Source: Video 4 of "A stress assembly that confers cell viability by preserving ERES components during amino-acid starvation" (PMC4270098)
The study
The authors starve cultured Drosophila S2 cells of amino acids by placing them in Krebs Ringer Bicarbonate buffer (KRB), and examine the protein assemblies found in the cytoplasm, including Stress Granules and structures they call Sec bodies.

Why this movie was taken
It is part of a comparison of fluorescence recovery after photobleaching (FRAP) in these two assemblies. The cells express FMR1-sfGFP (white; an RNA-binding protein used to mark Stress Granules; the caption prints "FMP1") and were starved for 4 h. According to the caption, one Stress Granule is bleached entirely; the methods give a 488 nm laser at full power for 750 ms. The frames do not mark which spot was targeted. Single panel, spinning disk microscope, no printed clock or scale bar. Frame timing is unsure: the caption says every 10 ms for at least 20 s, then every minute; the methods say every 10 ms for 14 s, then every 10 s for 2 min; the file has only 131 frames. Playback is 7 frames/s.

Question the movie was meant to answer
After a whole Stress Granule is bleached, does its fluorescence change over time, and if so how fast and how much?

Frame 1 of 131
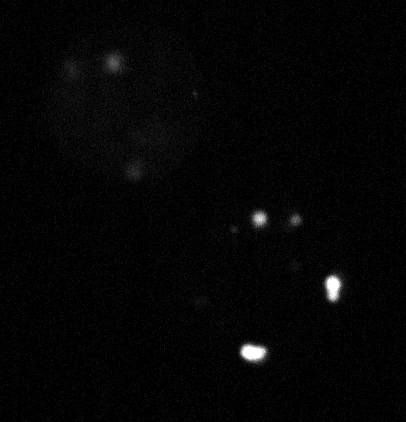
These are starved Drosophila S2 cells whose FMR1, an RNA-binding protein that represses translation, has gathered into Stress Granules. In S2 cells kept in KRB, FMR1-marked Stress Granules contain polyadenylated RNA (PMC8445602), as expected if stalled mRNAs condense with RNA-binding proteins. With no membrane in the way, FMR1 can pass between granule and cytosol; in arsenite-treated Schneider cells it does (PMC3567066). Bleaching a whole granule tests that exchange here: mixing within it cannot restore the total signal, so recovery must come mainly from unbleached FMR1-sfGFP arriving from outside, at a rate set by supply and by how tightly the resident molecules are bound.

After 4 h in KRB, one cell holds two very bright granules and several dimmer, rounder ones, while its cytosol is nearly black, so the soluble pool available for exchange may be small. The two bright granules are two-lobed, perhaps from partial fusion or from neighbours touching. Their signal is saturated, which hides internal structure and could mask modest losses. The neighbouring cell has a clearly stronger cytosolic haze, roughly seven times that of the first cell, so it keeps more FMR1-sfGFP diffuse in this plane; its granules look weak and blurred, probably because they lie out of focus. No granule is obviously bleached, so this is probably the pre-bleach state.

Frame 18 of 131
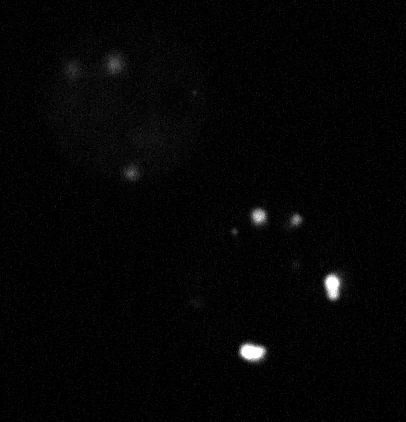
The Stress Granules hold their FMR1 over this interval, and none has been visibly bleached, so this still looks like the baseline against which loss and recovery will be judged. The large round granule keeps its starting brightness, so imaging itself is costing it little fluorescence. The smaller round granule and the smallest focus become brighter and sharper, by nearly a fifth in total signal for the former, probably by moving toward the focal plane rather than by gaining FMR1. The two brightest stay clipped, so a small change in them would not show.

The granules also shift slightly, by less than their own width and in different directions: the large round one and the smallest focus move opposite ways. That suggests jostling within a crowded cytoplasm rather than drift of the whole cell. In the neighbouring cell, the lowest focus likewise shifts and sharpens.

Both two-lobed granules keep their outlines, neither rounding up nor separating. With frame timing uncertain, this may span only a fraction of a second, too short to call them solid-like.

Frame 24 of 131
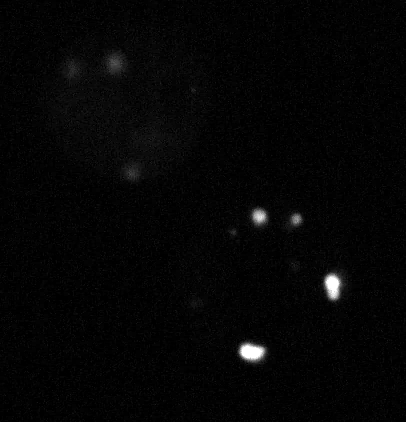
The Stress Granules still keep their FMR1 and none has been bleached, so the cell remains in its baseline state. The large round granule holds its brightness and position, while its smaller round neighbour keeps brightening a little, probably still coming into focus. Both two-lobed granules keep their outlines, with no fusion, splitting or rounding.

The smaller lobe of one two-lobed granule now looks slightly less saturated than the larger lobe. That is far too small and gradual for a full-power bleach, and a slight tilt, focus change or mild fading from imaging could explain it. It does hint that this lobe is thinner or holds less FMR1 than its partner.

The smallest focus shifts slightly and looks fainter and more blurred, while its larger neighbours barely move. Small assemblies should be jostled more easily by the cytoplasm, so it is probably wandering in depth rather than dissolving. The cytosol stays nearly black, with no sign of FMR1 being released from the granules.

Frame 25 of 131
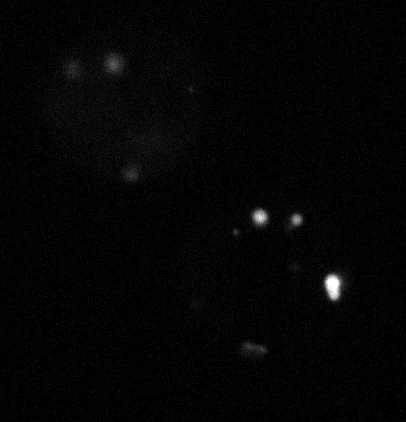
One Stress Granule, the wider of the two two-lobed ones, has now been bleached. The laser destroyed most of its sfGFP chromophores, so its FMR1 is probably still in place but dark. The granule drops from saturated to a faint trace between consecutive frames while every other granule stays bright, which fits a targeted pulse rather than disassembly or a loss of focus. The true fractional loss is uncertain because the starting signal was clipped.

The trace keeps the length and two-lobed form of the original, displaced slightly toward the cell's other granules and brightest along that side. This uneven remnant is probably FMR1-sfGFP that escaped the pulse, though some exchange during the 750 ms cannot be excluded. It sets the floor for judging recovery.

The unbleached granules remain the reservoir and the fading control. The smallest focus has sharpened again, supporting wandering in depth rather than dissolution.

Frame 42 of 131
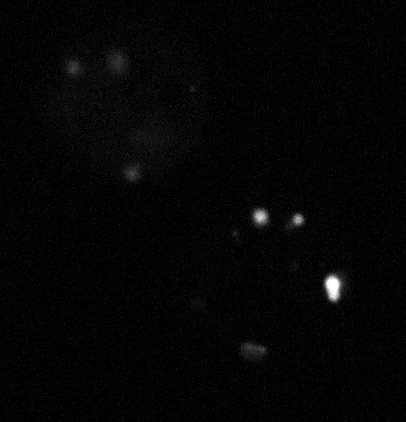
The bleached Stress Granule has begun to regain fluorescence, most simply because unbleached FMR1-sfGFP is entering from the cytosol and binding where dark molecules have left. Its trace brightens gradually and fills out from an uneven band along one side into most of the granule's body. Internal mixing alone should dim the band as it filled the darker side, yet the band stays about as bright, which suggests a net gain. Some redistribution within the granule probably contributes, and sfGFP returning from a reversible dark state or a slight tilt could mimic part of the rise.

Recovery is still small: the granule remains far dimmer than its unbleached two-lobed partner. A sparse soluble pool or slow release of bleached FMR1 could each limit it. The round granules show no clear loss, so they are not visibly draining to supply it; the saturated partner cannot tell us. The granule keeps its elongated outline, so its scaffold apparently survived the pulse.

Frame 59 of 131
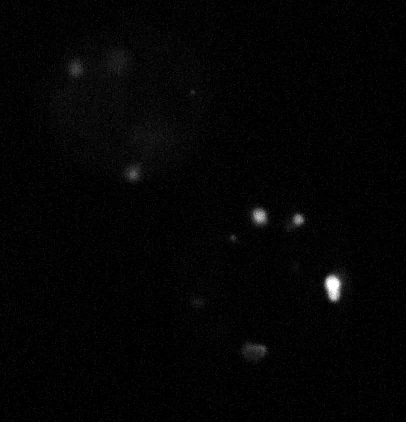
The bleached Stress Granule continues to regain FMR1-sfGFP, more slowly than just after the pulse. Its total signal rises by roughly a tenth over this interval, a change easy to miss by eye but larger than the frame-to-frame scatter. Both round granules dim slightly over the same frames, so a general brightening or better focus across the cell does not explain the gain. The quick first rise may have used up the FMR1 able to enter fastest, or included sfGFP returning from a reversible dark state, leaving slower replacement of firmly held bleached molecules.

Signal within the granule stays uneven, still brighter along the side facing the cell's other granules, but it shifts along that band: the lobe nearer the unbleached partner brightens while the other end of the band dims. A small rotation or slow local redistribution could do this. Free internal mixing should have evened out the band, so movement inside is restricted.

The smallest focus keeps wandering, and in the neighbouring cell one upper focus blurs while the other sharpens, so the cytoplasm still allows assemblies to move in depth.

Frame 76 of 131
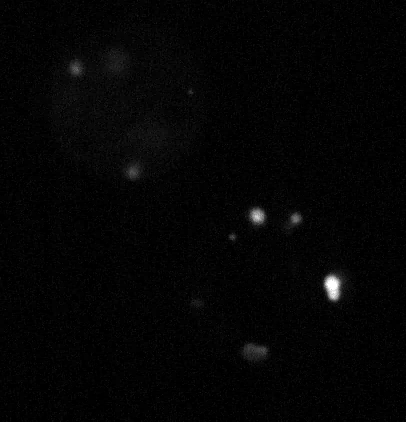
The bleached Stress Granule evens out while still slowly gaining FMR1-sfGFP, by somewhat under a tenth over this interval. The brighter band facing the cell's other granules looks softer mainly because the darker body fills in; the band itself keeps about the same brightness. Redistribution inside a closed granule would have drained the band as the body rose, so fresh FMR1-sfGFP arriving from the cytosol and replacing dark molecules is the simpler reading. Some internal mixing probably contributes, and a small rotation could soften the contrast.

The granule remains far dimmer than its unbleached partner, so recovery still looks limited. The partner shows its waist more clearly as its smaller lobe falls further below saturation, and the smaller round granule dims, whereas the large round one holds. Such unequal changes suggest focus or tilt more than uniform imaging loss, though release of some FMR1 cannot be excluded. Neither two-lobed granule rounds up.

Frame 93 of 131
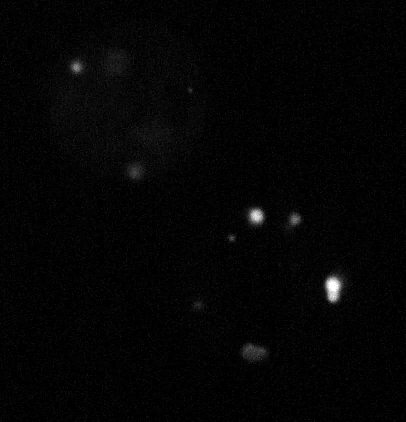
The bleached Stress Granule still gains FMR1-sfGFP slowly, by about a twentieth over this interval, and its signal keeps evening out. The bright patch at the end nearer the unbleached partner stops growing while the opposite lobe brightens in both its band and its body. Replacement of dark FMR1 spread through the granule, with some internal mixing, fits this. The outline also tilts slightly, however, so rotation could account for part of the change between lobes.

The granule remains far dimmer than its partner. The large round granule becomes a little brighter and the neighbouring cell's haze holds steady, so fading from imaging is unlikely to be cancelling a large influx. Most bleached FMR1 has therefore probably not been replaced yet, either because it is held firmly or because little fluorescent FMR1 is free in the nearly black cytosol; this movie cannot separate the two.

The partner's smaller lobe stays less saturated than the larger one, and the two neither separate nor round up. In the neighbouring cell, one upper focus has become compact and bright while the other stays a faint blur, as if the two were moving in depth in opposite directions.

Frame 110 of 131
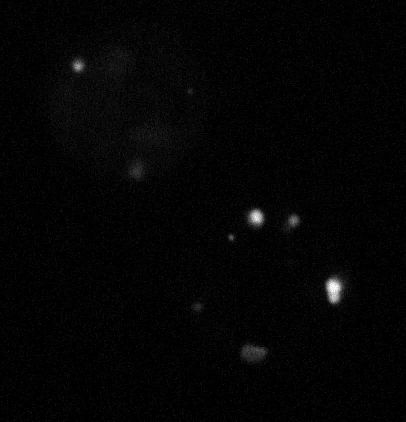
The bleached Stress Granule goes on gaining FMR1-sfGFP very slowly, by about a twentieth, and is now lit almost evenly through both lobes. The band facing the other granules has not drained into the rest: it is at least as bright as before, and the body has caught up part of the way. With the outline nearly unchanged, rotation explains little of this, so gradual replacement of dark FMR1 throughout the granule becomes more likely, with mixing inside as a possible helper.

The unbleached partner gradually comes out of saturation, its clipped core shrinking in both lobes. General fading from imaging does not explain it well, because the round granules end the interval as bright as they began and the neighbouring cell's haze holds steady. Tilt or movement in depth is more likely, although slow loss of FMR1 from this granule cannot be excluded. The bleached granule still lies far below it, so most of its FMR1 apparently remains unreplaced.

The partner's lobes stay joined without rounding up, and the cytosol remains nearly black, so no dispersal of FMR1 is evident.

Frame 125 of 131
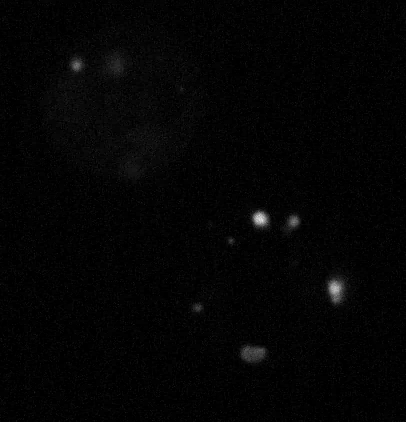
The bleached Stress Granule keeps replacing FMR1-sfGFP slowly, then shows a larger step. Its signal creeps up by a few per cent to frame 123 and by a further tenth by frame 125, becoming more even with its two lobes clearer. It remains well below its starting level. The gap to its unbleached partner narrows mainly because the partner loses about a third of its signal and blurs between frames 124 and 125; that part should not be read as recovery.

Other assemblies change in the same step but in different directions: the large round granule shifts while staying bright, the smallest focus fades, another faint focus sharpens, and foci in the neighbouring cell also rearrange. That mixture fits movement in depth or a focus shift better than sudden FMR1 release, and no cytosolic haze appears. A switch to longer frame spacing would explain why so much movement shows at once and why the bleached granule gains more per frame, though the timing cannot be confirmed.

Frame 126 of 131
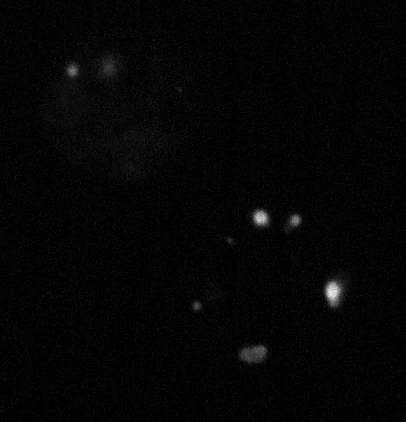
The bleached Stress Granule gains more FMR1-sfGFP, its total signal rising by about an eighth in this single frame step, while its brightest parts change less. The gain is larger per frame than anything since the first moments after the pulse, which fits a longer interval between frames. Part of it could come from better focus.

The unbleached partner regains much of its lost brightness in the same step while shifting and sharpening. This supports movement in depth or focus as the cause of its dip, rather than FMR1 leaving the granule. The bleached granule remains well below it, and the gap widens again only because the partner has come back into view.

The bleached granule also tilts, one lobe moving toward the cell's other granules, yet both lobes stay joined and almost evenly lit. The even signal therefore survives a change of orientation, so it is not merely a viewing effect.

Faint out-of-focus signal appears beside the partner and the small round granule, probably other assemblies at a different depth. The neighbouring cell's two upper foci move together, unlike the smaller shifts here, so that cell or its contents probably moved. Such large steps between consecutive frames support the longer frame spacing.

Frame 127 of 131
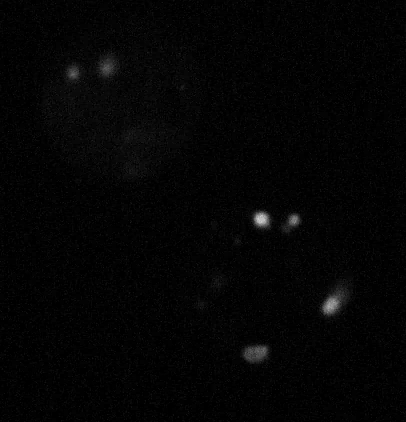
The unbleached partner turns within the cytoplasm, and its brightness falls again because part of it leaves the focal plane, not because it releases FMR1. Its brightest part now lies about where its smaller lobe was, and a blurred tail extends away from the cell's other granules. The larger lobe has probably tipped out of focus as the smaller came in, though a whole-granule shift could look similar. The faint signal beside it, which I assigned to another assembly, may instead be an out-of-focus part of this granule.

The bleached Stress Granule also shifts and looks shorter and slightly brighter, still nearly even. Foreshortening by tilt would stack more FMR1-sfGFP along the line of view, so this small rise is not clear evidence of recovery. The narrower gap again comes mostly from the partner.

The large round granule stays bright, while small foci fade or appear separately, so assemblies are moving individually in depth. The cytosol stays nearly black.

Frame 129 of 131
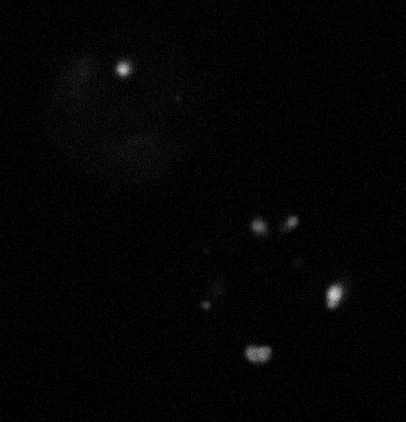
The bleached Stress Granule has regained much more FMR1-sfGFP, the largest gain so far: its total signal rises by about a third over this interval, all of it after frame 128. Both lobes are now distinct and almost equally bright. The granule keeps its area and the sharpness of its outline, so foreshortening or better focus does not account well for the rise. The cell's round granules dim as this one brightens, which also rules out a general brightening. Influx over a longer interval is the most plausible cause, though the change of focus makes its exact size uncertain. The granule remains dimmer than its partner, so replacement is still incomplete.

The partner brightens as both lobes come back into view and most of its blurred tail disappears, supporting the idea that the tail was its tilted larger lobe. The large round granule loses more than half its signal and blurs, probably leaving focus, so its new similarity to the bleached granule is not evidence of equal FMR1 content. In the neighbouring cell, one focus sharpens while the other fades to a faint blur; fusion is not shown.

Almost everything stays still from frame 127 to frame 128, then rearranges in one step, suggesting uneven frame spacing.

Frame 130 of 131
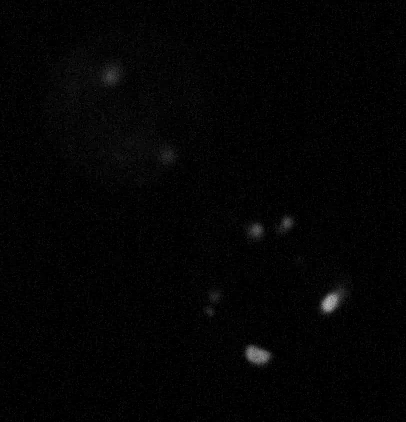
The bleached Stress Granule keeps its large recent gain in FMR1-sfGFP and adds a little more, by under a tenth, even as it turns within the cytoplasm. One end swings toward the cell's round granules and the waist becomes less distinct, but the body is now lit evenly from side to side. A gain that persists through this change of orientation makes slow influx more likely than a favourable viewing angle, although focus still cannot be fully excluded. The softer waist is probably a changed view of the lobes rather than fusion.

The unbleached partner also turns, dims slightly and regains its blurred tail, consistent with its larger lobe tipping out of focus again, so the narrower gap overstates recovery. The large round granule dims further. In the neighbouring cell, the sharp focus blurs while another appears farther off. Such opposite changes again suggest movement in depth, and the cytosol shows no new haze of released FMR1.

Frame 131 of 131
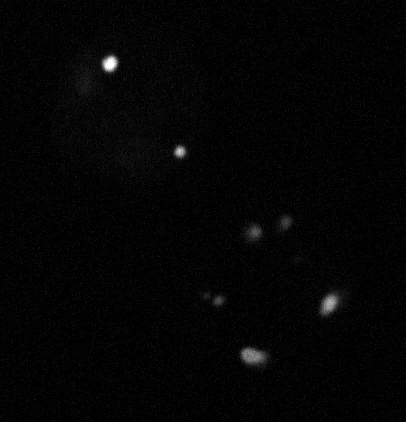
The neighbouring cell brings two compact Stress Granules into focus, one bright enough to saturate, without any gain in its cytosolic haze, which is weaker than earlier. Both sharpen in one step close to where blurred foci lay, so they probably moved in depth rather than assembling anew, although their identity across the gap is uncertain. That cell therefore holds at least one granule comparable to the bright ones next door.

The bleached granule turns slightly, shows its waist again and holds the FMR1-sfGFP it has regained, with no further rise in this step. Its unbleached partner dims and loses most of its tail, so their near match overstates recovery.

Overall, the bleached granule's signal falls to about an eighth of its clipped starting level, rises quickly but slightly, climbs slowly without a true plateau, then gains most over the last, longer intervals, ending at about 40% of the start. That fits partial exchange with outside FMR1, limited within this movie by firm binding, scarce soluble FMR1 or both. For comparison, GFP-dFMRP in arsenite-induced granules of Schneider cells recovered to about 55% in 140 s (PMC3567066). Clipped signal, shifting focus and uncertain timing keep the fraction approximate and the rate unmeasured here.

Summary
In starved S2 cells, FMR1 concentrates in Stress Granules, membraneless RNA–protein assemblies that can exchange molecules with the cytosol. One cell holds two saturated two-lobed granules and several dimmer ones in nearly black cytosol; its neighbour keeps clearly more FMR1 diffuse. Between frames 24 and 25, the pulse leaves only a faint, uneven trace of the wider granule, about 13% of its clipped starting signal. It regains a little quickly, then climbs slowly and steadily to about 22% by frame 123, its darker body filling in. From frame 125 assemblies rearrange in larger steps, suggesting longer frame intervals, and the granule reaches about 42%. Unbleached FMR1-sfGFP arriving from the cytosol, and ultimately perhaps from other granules, is the likeliest source. The granule keeps its elongated form, so its scaffold apparently survives. If the last seven frames are 10 s or 1 min apart, they span roughly one to seven minutes, less if frames 127 and 128, which barely differ, are closer together.

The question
Answered in part. The bleached granule's fluorescence recovers, partially and slowly. It rises by about a fifth of its residual signal by frame 42, keeps rising with no real plateau to frame 123, and then nearly doubles by frames 130–131; about 70% of the whole gain comes in those last frames. It ends near 40% of its start after a rough allowance for clipping, so about 30% of the lost fluorescence has returned. Fading is slight: the neighbour's haze loses only about 5% over frames 25–123. Focus affects the last frames more, and the near match with the partner at frame 131 misleads because the partner has dimmed and tilted. Uncertain timing prevents a half-time, some early rise could be reversible sfGFP switching (which acts within seconds, PMC4169462), and one granule cannot separate firm binding from scarce soluble FMR1.

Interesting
1. Both large granules stay elongated, and the bleached one still shows a waist at frame 131. This could mean arrested fusion of gel-like bodies, or merely docked granules. I am sure of the persistence over this movie, unsure of the cause. Longer two-colour imaging of touching granules, with 1,6-hexanediol as a rough test (it also impairs kinases and phosphatases, PMC7948595), would help.

2. The bright band left after bleaching becomes less distinct because the darker body roughly doubles in brightness by frame 123, while the band itself does not drain. This points to replacement of FMR1 from outside more than to internal mixing, which would dim one side as the other brightened. I am moderately confident, as rotation and some mixing may contribute. Half-bleaching a granule in 3D would measure the mixing directly.

3. The large bleached granule stays nearly in place, though it turns, while small foci shift and change sharpness. Size-dependent diffusion in a crowded cytoplasm could explain this, as could tethering to the cytoskeleton. My confidence is low. Tracking granules of many sizes in 3D, with and without microtubule or actin depolymerisation, would test it.

